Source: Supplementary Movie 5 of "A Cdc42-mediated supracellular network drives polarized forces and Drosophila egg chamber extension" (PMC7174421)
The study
The authors look at the follicle cells, the single epithelial layer around the Drosophila egg chamber, and test what the small GTPase Cdc42 does in the actin and myosin network at their basal side. One tool is a photoactivatable dominant-negative Cdc42 (PA-Cdc42DN), in which blue light opens a LOV2 domain and exposes the Cdc42 part.

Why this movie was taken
It belongs to the photoactivation experiments on late stage 9 and stage 10A egg chambers, dissected and imaged live. The follicle cell expresses PA-Cdc42DN with the C450M change, which stabilises the dark state of LOV2 and serves as the light-insensitive control. Myosin II is tagged with GFP, shown here in grey (brighter means more myosin). It is a confocal view of the basal side, about 1 µm inside the cell. The photoactivated region covers the whole field of view; in these experiments the 458 nm light scan was repeated through the time-lapse. Single panel; printed clock in minutes and seconds, 00'00" to 30'30", about 30 s per frame. Scale bar 5 µm.

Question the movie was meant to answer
Do the amount and distribution of basal myosin II in a cell with this construct change over about 30 min of blue light, and if so, where and how?

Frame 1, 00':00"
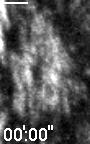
This follicle cell holds a moderate, patchy load of myosin II on the contractile network lining its basal side, next to the basement membrane that encloses the egg chamber. In these cells, parallel actin bundles normally run across the basal side, perpendicular to the egg chamber's long axis, with integrin adhesions at their ends. Earlier work shows that Rho1 stays steadily active at the basal junctions while Rho kinase, downstream of it, pulses and loads myosin every several minutes (PMC5865161), without synchrony between cells (PMC7961075), so the layer squeezes the growing egg chamber and helps it elongate. Cdc42 organises actin through its effectors; its role in this basal network is the study's question. With C450M, LOV2 cannot form the light-induced flavin bond, so the dominant-negative Cdc42 should stay masked, and the movie tests what blue light and repeated imaging do alone. Some LOV proteins lacking this cysteine still respond to light (PMC4682037), so masking is expected rather than guaranteed.

At time zero, myosin-GFP forms roughly parallel, grainy streaks, as expected if the motor sits along stress fibres. Two denser clusters flank a myosin-poor gap in the middle of the cell, so loading is uneven between bundles. One neighbour's edge is far brighter while others are dim, which fits cells at different phases of pulsing, though expression or focal depth could also differ. One frame cannot show whether this cell's myosin is rising or falling.

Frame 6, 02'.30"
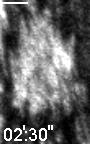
The cell is now loading myosin II onto its basal network, probably the rising phase of one of its pulses. Little changes in the first minute. From about 01:30, myosin-GFP brightens across most of the basal side and the myosin-poor gap between the two clusters gradually fills. Loading is steepest beside one lateral edge, where thin streaks thicken into the cell's densest patch by 02:30. That stepwise build-up fits local Rho kinase activity, which phosphorylates myosin so that it assembles into filaments on existing actin bundles, although neither is imaged here.

The bright neighbour's edge shrinks and dims over the same interval, so a general gain in signal is unlikely, and the opposite trends fit out-of-phase pulsing; a tilt in focus could still contribute. The basal outline does not clearly narrow, so more myosin has not yet produced obvious shortening. With Cdc42DN expected to stay masked, this rise is most simply the cell's own rhythm, though an effect of light itself cannot be excluded yet.

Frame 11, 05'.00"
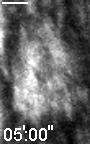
The cell passes the broadest point of its pulse and begins to unload myosin II on one side while holding it on the other. Between 03:00 and 03:30, the dense patch beside one lateral edge loosens as myosin-GFP evens out across most of the basal side. From 04:00 that half dims, while bundles in the opposite half thicken into a continuous dense band by 04:30–05:00. The original myosin-poor gap stays filled by the flank of this band; a new poor strip opens about 2 µm away, inside the fading half. No patch crosses the cell, so bundles are probably gaining and losing myosin locally: Rho kinase favours filament assembly, and myosin phosphatase, known to act in these cells, favours release. The pulse therefore seems only partly synchronised within one cell.

The neighbour's edge brightens again, though some softening from 04:00 suggests that focus contributes to the changes. The basal outline still shows no clear sustained narrowing. Myosin has been redistributed without obvious collapse or runaway accumulation, which is consistent with masked Cdc42DN.

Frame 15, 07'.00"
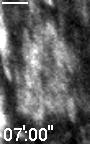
The cell now unloads myosin II from the half that was still holding it, so the falling phase of the pulse reaches both sides. The dense band of 05:00 loses roughly a quarter to a third of its myosin-GFP along its length by 07:00. The steepest drop comes by 05:30, though that frame is also softer in focus, and the decline continues in the sharper frames that follow. By 07:00 the band has resolved into separate narrow streaks, while the other half keeps a moderate load. The streaks keep their orientation, so bundles persist as phosphatase activity probably outpaces Rho kinase. Basal F-actin is known to pulse much like myosin in these cells (PMC4759631), so the bundles may be thinning as well as shedding motor.

The neighbour's edge brightens strongly meanwhile, which argues against uniform bleaching and fits out-of-phase pulsing, although tissue drift also brings more of that cell into view. Both lateral edges of our cell shift the same way, so this is movement rather than narrowing. A rise and partial fall over about seven minutes suits an ordinary pulse with Cdc42DN masked; a second rise would strengthen that reading.

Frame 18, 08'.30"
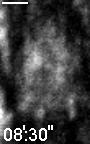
The cell moves toward a low in its myosin II load, but most of the abrupt dimming here is not its own. At 07:30 the load is still substantial, and the long streaks have broken into shorter patches. At 08:00 myosin-GFP becomes more even and grainy in a single 30 s step, and the neighbour's edge and the dark spaces between cells lose a quarter or more of their signal, proportionally more than our cell's centre. A drop shared so widely is probably a change of focal depth or signal level rather than synchronous release.

By 08:30 the loss is more local: one end of the cell and the edge of one half dim further, while much of the opposite half holds. That uneven decline fits some real unloading, with phosphatase activity probably ahead of Rho kinase on those bundles. Myosin persists in one mid-cell patch and a few foci at one end of the cell, perhaps where bundles approach their adhesions. The basal outline neither collapses nor clearly relaxes. A decline alone cannot exclude an effect of light; reloading would point to an intact rhythm.

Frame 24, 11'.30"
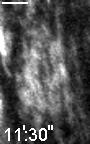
The cell reloads myosin II onto its basal network, giving the second rise expected from an intact pulse. Myosin-GFP stays low through 09:30, when the persistent mid-cell patch also fades. At 10:00 fine streaks reappear abruptly, including thin ones reaching past the former ends of the signal. The neighbours and the cell's margins gain most in this step while one loaded half hardly changes, so it is probably a return to the plane of the bundles.

From 10:00 to 11:30, at more similar sharpness, both halves brighten gradually, by about a third. One lateral side builds a compact focus, while the other fills with thickening streaks around a still myosin-poor middle. Rho kinase activity has probably risen again, reloading motor onto bundles that kept their orientation. The neighbour's edge brightens a little too, so focus may add to the rise and the two cells are not strictly out of phase here. Recovery under repeated blue light argues against progressive myosin loss and supports masked Cdc42DN.

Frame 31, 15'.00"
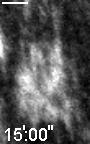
The cell carries its second pulse to a high load, and its two halves again load myosin II out of step. At 12:00 both sides brighten. By 13:00–14:00 one lateral half has gathered myosin-GFP into a broad dense mass, while much of the opposite half lags. That second half then catches up, most clearly between 14:30 and 15:00, when its streaks thicken into a dense band and the middle stays myosin-poor. Rho kinase is probably activated locally, repeating the partial synchrony of the first pulse.

From 12:00 to 13:30 one end of the cell empties, the loaded zone retreating there by about 2 µm, while myosin extends roughly 1.5 µm further toward the other end. The loaded zone therefore shifts along the bundles; tissue drift explains part of this, and it is not clear shortening. The neighbour's edge shrinks and dims as our cell stays bright, making a general gain in signal unlikely. A strong load after 15 minutes of blue light supports masked Cdc42DN.

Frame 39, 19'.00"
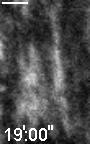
The cell passes the peak of its second pulse and unloads myosin II again, first unevenly and then across most of its base. From 15:00 to 16:30 the dense focus in one lateral half loosens while the opposite half concentrates myosin-GFP into a compact mass, so the halves remain out of step. That mass thins from 17:00. Myosin bridging the two halves toward one end of the cell gathers into a focus at 17:30–18:00 and spreads out again by 18:30, with little overall loss there, while the mid-cell strip between the halves empties steadily. By 19:00 both halves are dimmer, and one retains a long, narrow streak.

Phosphatase activity probably outpaces Rho kinase again, with some bundles keeping motor longer than others. The streak's unchanged orientation suggests that its actin bundle persists. The bright neighbour's edge fades until about 17:00 but then partly recovers while our cell goes on dimming, so bleaching is unlikely to explain the decline. The base does not clearly narrow. A second rise and fall is consistent with continued pulsing and masked Cdc42DN; a third rise would weigh against light-driven loss.

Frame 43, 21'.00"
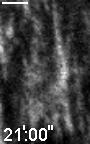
The cell probably keeps unloading myosin II from one half while the other holds it along a single prominent bundle. At 19:30 a compact myosin-GFP focus sharpens in the first half. At 20:00 that focus is broken up and much dimmer, but in the same 30 s step the whole scene jumps about 0.7 µm sideways, and neighbours' edges and fine streaks brighten or appear. The plane has therefore probably changed, and this step cannot be read as release. From 20:00 to 21:00 the first half goes on fading more gradually to a diffuse, grainy remnant, which is better evidence of unloading. The opposite streak stays bright, and its thin end toward one pole of the cell is clearer from 20:00. Phosphatase activity probably dominates around one set of bundles while Rho kinase still sustains myosin filaments on the other.

Loss in one half beside retention in the other argues against bleaching alone, although a tilt of the new plane could exaggerate the contrast. No narrowing can be inferred across the jump. The third rise has not come yet; this is still uneven unloading, compatible with masked Cdc42DN.

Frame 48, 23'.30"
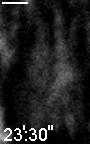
The cell first concentrates its remaining myosin II on part of the one bundle that was still loaded; whether it then unloads everywhere is uncertain. From 21:30 to 22:30, myosin-GFP gathers into a compact mid-cell mass that broadens, while the streak toward either pole thins, leaving a separate bright focus near one end. The opposite half stays diffuse and patchy. Rho kinase activity may persist locally as phosphatase dominates elsewhere, or myosin filaments may be pulled together along the bundle; GFP intensity alone cannot separate these.

At 23:00 and especially 23:30, the whole base dims abruptly and its streaks blur, and the neighbours' edges fade too. Loss this fast and shared across cells is more likely the focal plane leaving the bundles than synchronous myosin release, although some real unloading may be hidden within it. The blurred mass remains the cell's brightest region, so its uneven loading survives. This drop is therefore poor evidence against masked Cdc42DN; refocused bundles would be needed to judge it.

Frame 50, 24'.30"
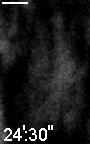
The cell shows no clear new step in its myosin cycle: it keeps a low, uneven apparent load, still weighted toward the half that held the last prominent bundle. At 24:00 the mid-cell mass persists as an oblique patch. By 24:30 it has softened into a broader, more diffuse zone, and the separate focus near one pole has faded. This could be real unloading, with phosphatase activity freeing motor filaments from the last loaded bundles.

However, the neighbour's edges also dim and blur over the same minute, so the focal plane has probably not returned to the bundles, and bleaching may add to the loss. The difference between the two halves survives, which suggests that some local control of myosin persists beneath the blur. The basal outline shows no clear narrowing or spreading. The interval therefore neither supports nor weakens masked Cdc42DN; a third rise has still not appeared.

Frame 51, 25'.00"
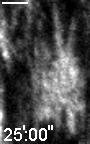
The cell still carries a substantial myosin II load on its basal network, so most of the apparent loss since 23:00 was not real unloading. Within one 30 s step myosin-GFP brightens severalfold and fine streaks reappear, while the neighbour's edge sharpens and brightens too. A change this abrupt and shared between cells is best explained by focus returning to the bundles.

The refocused cell also holds more myosin than at 22:30, the last sharp view. The neighbour and the thin polar streaks are only about a third brighter, whereas signal around the former compact mass is nearly doubled and on its far lateral side more than doubled. Myosin now forms a broad, grainy meshwork centred on the prominent bundle and extending beyond it, with streaks toward both ends; the outer strip of the half that unloaded earlier stays dim, though drift blurs that boundary. Rho kinase activity has probably reloaded these bundles during the blurred interval, giving a third rise whose start is hidden; a slightly different depth could also broaden the pattern. Strong myosin after 25 minutes of blue light argues against progressive loss and supports masked Cdc42DN.

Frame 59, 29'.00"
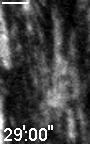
The cell gathers its basal myosin II into one compact mass, then unloads it, so the broad meshwork at 25:00 was probably near the crest of the third pulse. From 25:30 to 27:00 myosin-GFP condenses into the middle of the cell, toward one pole, while the surrounding meshwork thins. In these cells Rho kinase spreads inward from the junctions and phosphatase follows it (PMC5865161), so motor could be loaded centrally as it is cleared from the margins; alternatively the network could contract and pull filaments inward. Intensity alone cannot separate these.

By 27:30 the mass has shrunk to a small focus, and by 28:30 it has largely dispersed. At 29:00 the whole field dims slightly, and a dim patch remains, yet streaks toward both poles persist, so the actin bundles probably remain anchored. The neighbour's edge brightens and widens until about 27:30 and stays fairly bright, which argues against bleaching or focus as the main cause of the loss to 28:30, although drift brings more of it into view. The base shows no clear narrowing. Another local rise and fall this late fits masked Cdc42DN.

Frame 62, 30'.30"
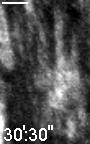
The cell begins to reload myosin II onto the middle of its basal network, so the unloading that reached 29:00 was not a final loss. The small brightening at 29:30 is shared by neighbours and by the dark spaces between cells, so it is not evidence of loading. From 30:00 myosin-GFP fills the space between the main bundle and its lateral neighbour, and by 30:30 it concentrates into bright foci, the clearest step. In that last step the adjacent cell's edge and the depleted half do not gain, so a general rise in signal is unlikely, though a small focal change could contribute. The streak toward one pole shortens from its inner end. Rho kinase activity is probably rising locally again, although contraction could also gather existing filaments; the bundles keep their orientation and the base does not clearly narrow.

After 30 minutes of blue light, this cell has redistributed its myosin repeatedly, with peaks roughly ten to twelve minutes apart. Later peaks are lower or narrower than the first, but there is neither runaway loss nor lasting accumulation. That fits masked Cdc42DN, but one cell with focal drift cannot exclude a subtle effect; the light-sensitive construct is the needed comparison.

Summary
The follicle cell loads and unloads myosin II on parallel basal bundles that keep their orientation. Other work shows that Rho kinase drives such pulses downstream of steadily active junctional Rho1 (PMC5865161), on actin linked to integrin adhesions; here only myosin is visible.

From an uneven start, myosin-GFP rose from about 01:30, peaked around 03:00–04:30 and fell to a low near 09:30–10:00. It rose again to a high load at 14:00–16:30, then declined unevenly until about 22:30, when one long bundle remained prominent. The two halves of the cell often loaded out of step. Abrupt changes at 08:00, 10:00, 20:00, 23:00–24:30 and 25:00 were shared with neighbours or came with a jump of the scene and were mostly focal. Even so, at 25:00 the cell held more myosin than at 22:30, so a third rise began unseen. It condensed toward mid-cell by 27:00 and dispersed by 28:30–29:00, and local reloading was visible at 30:30. Phosphatase probably removes motor between rises, although contraction could also gather it. The base never clearly narrowed, but drift limits that judgement.

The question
Partly. Basal myosin changes repeatedly but shows no runaway loss or accumulation: the load is substantial at 00:00, 07:00, 15:00, 25:00 and 30:30, with lower phases near 09:30–10:00, 21:00–22:30 and 29:00. The second and third peaks carry about 70% of the first peak's integrated signal, and they are similar to each other. By contrast, the light-sensitive construct's companion movie (Supplementary Movie 4) loses about 80% of its basal signal while its neighbours stay bright. Distribution changes more: two flanking clusters at 00:00, a prominent streak at 19:00–21:00, a mid-cell mass at 27:00, and by 30:30 foci mainly in one half, with the other depleted. This fits pulsing with Cdc42DN masked, although peaks 10–12 min apart are slower than the roughly 5 min in the wild-type companion movie and the 6–8 min average period in a published model (PMC4759631). The 23:00–24:30 frames cannot be used to judge amount. One cell, focal drift and no unilluminated comparison leave a subtle light effect, or a lasting shift in distribution, unresolved.

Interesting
First, the halves of one base load out of step (03:30–05:00, 13:00–15:00 and 20:30–22:30). Since Rho1 activity is reported not to pulse, Rho kinase or phosphatase may be controlled bundle by bundle. I am moderately confident of the asynchrony, less of the cause. Image Rho kinase, phosphatase, myosin and actin in focus-tracked stacks.

Second, the loaded zone narrows late, from about 10 µm across to about 7 µm, and shifts sideways by more than the estimated 2 µm of drift. This could reflect chance variation between pulses, gradual network remodelling, or cumulative effects of light or culture. Confidence is low because the tissue drifts and the plane changes. Compare myosin distribution in many cells with and without 458 nm scanning, after registering each cell's outline.

Third, myosin condenses toward mid-cell at 25:30–27:00 while the surrounding meshwork thins, without clear narrowing of the base. Filaments may be pulled inward, or be loaded centrally and lost at the margins, as inward spread of Rho kinase would predict. Condensation is fairly clear; its mechanism is uncertain. Photoconvert myosin at the margins and follow it, with membrane and integrin markers to measure cell shape and anchorage.

